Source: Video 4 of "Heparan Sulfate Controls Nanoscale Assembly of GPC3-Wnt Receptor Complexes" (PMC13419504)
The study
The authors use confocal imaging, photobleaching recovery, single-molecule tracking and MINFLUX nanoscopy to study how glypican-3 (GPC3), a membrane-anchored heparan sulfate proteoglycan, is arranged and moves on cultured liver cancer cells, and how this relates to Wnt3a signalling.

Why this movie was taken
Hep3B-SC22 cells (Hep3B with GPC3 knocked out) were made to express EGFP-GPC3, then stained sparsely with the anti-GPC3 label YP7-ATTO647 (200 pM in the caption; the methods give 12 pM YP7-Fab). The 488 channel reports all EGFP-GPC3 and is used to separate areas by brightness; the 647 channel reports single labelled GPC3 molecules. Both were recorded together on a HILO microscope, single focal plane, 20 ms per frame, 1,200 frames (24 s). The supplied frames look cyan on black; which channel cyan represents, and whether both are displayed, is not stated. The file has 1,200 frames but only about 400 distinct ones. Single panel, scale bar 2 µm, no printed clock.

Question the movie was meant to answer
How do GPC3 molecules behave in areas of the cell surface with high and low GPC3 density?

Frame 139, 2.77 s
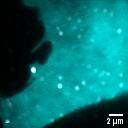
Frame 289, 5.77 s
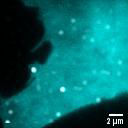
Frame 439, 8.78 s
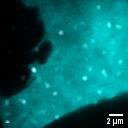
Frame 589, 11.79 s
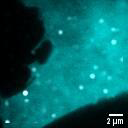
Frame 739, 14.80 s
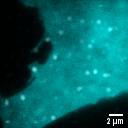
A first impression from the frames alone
The long-held sparse-area site was already occupied before its 11-s occupant appeared. Seen: the notes describe a spot that switches on at about 9.4 s and stays fixed to 20.8 s. The sheets show a fainter spot at nearly the same point at about 2.7-3.4 s, perhaps from 2.0 s, and a bright one there at 4.1-5.5 s. That signal is displaced by roughly half a micrometre at 5.8-6.2 s, before the later occupant appears within about 0.2 µm of the first position. Inference: either one molecule left and came back, or the sparse membrane contains a site that holds GPC3 repeatedly. A site in low-density membrane that captures repeatedly would separate trapping from local GPC3 abundance, which bears directly on the question.

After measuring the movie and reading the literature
One membrane spot held GPC3 twice
In one cell, one fixed point in a GPC3-poor area held a labelled molecule loosely for about two seconds, was dark for most of four seconds, and then held a labelled molecule rigidly for 11 seconds, but the movie cannot tell whether this was one molecule or two, or whether the point itself does the holding.

What failed first: I cannot show that re-used sites are a general feature of this cell. Of 5 sites with repeated stays, 3 had a real dark interval; without one that carries a faint persistent feature, 2 remain, which shifted tracks reach in 5-9% of trials. The other clean site lies in dense membrane. Video 2 gives little support: of its two pairs, the tighter was never dark. The tests that would settle the cause, two-colour sparse labelling and raw 647-only data, cannot be run here.

What is seen, at 1 site in 1 cell: the point that held a spot for 11 s had been occupied before. A spot drifts in during the first two seconds and hovers there from 2.4 to 4.4 s. Its mean position is 0.025 µm from the later occupant's. It brightens, leaves at 5.5 s and wanders about 0.6 µm away. At 6.64-6.72 s a spot is on the site again, with nothing at the wanderer's place, and then a spot is back outside. The wanderer fades near 7.8 s. At 9.32 s a spot appears at the site without a visible approach and stays to 20.8 s. Drift is 0.1 px or less. Only 1.3% of nearby positions were occupied as often beforehand, although the site was picked after the coincidence was noticed.

The two stays differ. The early molecule still moves (mean squared displacement to 0.015 µm²); the late one is immobile at the localisation limit (0.004 µm²). "Already occupied" is right; "held in the same way" is not.

What is untested: the cause. I favour a fixed anchorage or corral point used more than once (about 45%), by one returning molecule or by two. A blinking immobile label visited by a passer-by (27%) fits the flash and sudden onset. Coincidence, including label stuck to glass (26%), fits ATTO647N's known adhesion, the persistent off-cell spot and the borderline control. No EGFP enrichment marks the empty site.

The paper reports confined and free GPC3, plots knotted tracks in Fig 5A, and finds equal bound fractions in dense and sparse areas. Its pooled 280-ms segments do not test re-use of a place. Repeated anchorage of GPI-anchored proteins is known for prion protein and Thy1 (PMC5691105). What is left as new is one suggestive example for GPC3.

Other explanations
1) One immobile emitter with long dark periods, visited by a passing molecule. About 27%. For: abrupt onset without approach; the flash at 6.64-6.72 s; the late spot itself dims for about 0.4 s at 20.1-20.5 s. Against: the early molecule has a larger MSD and visibly wanders in and out; the wanderer is not seen elsewhere during the flash.
2) Coincidence, including a late spot that is YP7-ATTO647N stuck to glass. About 26%. For: flat late MSD at the noise floor; ATTO647N adheres (PMC3774629); one persistent off-cell spot in 2,555 px, so by area about 4 would be expected under the cell; borderline strict field test. Against: the off-cell spot is dimmer and shorter (DoG about 38 for 2 s, against about 71 for 11 s); 1.3% local rate.
3) Drift, compression or display artefact, or a fixed EGFP punctum at this site. About 2%. Against: drift at most 0.1 px; equal R, G, B increments, as expected of a grey 647 overlay; the site is not bright when empty.

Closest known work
PMC5691105 (passages read) is nearest: the GPI-anchored prion protein and Thy1 show repeated immobilisations of a few seconds within 24 and 3.5 nm, proposed to reflect clusters that recruit and release molecules. Left as new: one example, for GPC3, of a named position occupied again after a dark interval, in a loose then a rigid state.
PMC13419504 (source, opened): same movie; pooled confinement, no site-by-site re-use.
PMC9320997 (passages read): heatmaps of overlapping confinement zones for membrane probes and glutamate receptors; same analysis idea, different molecules.
PMC8394669 (passages read): recurrence-matrix detection of trapping; a method.
PMC3774629 (passages read): ATTO647N adhesion to glass, the basis of a rival.

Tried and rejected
- General re-use of sites across the cell: the first tests gave 0 of 300 shifts as high, but included flickering static features and pairs that were never dark. With both removed, 2 sites remain, P 0.053-0.090. Claim withdrawn.
- Video 2 as a repeat: its tightest pair is a track break.
- Drift as the cause: at most 0.1 px.
- Fixed EGFP punctum at the site: not brighter than its surroundings when empty.
- Early stay looking looser only because it is dim: rejected.
- Brightening at 4-5 s as a simple merger with the neighbour near x 75: not secure, the neighbour is still visible at about 4.8 s.
- Incoming molecule before 9.32 s: none in alternate kept frames from 7.84 s; every kept frame from 8.88 s shows only a spot about 9 px away.
- Literature on ATTO647N dark times of seconds: nothing useful.

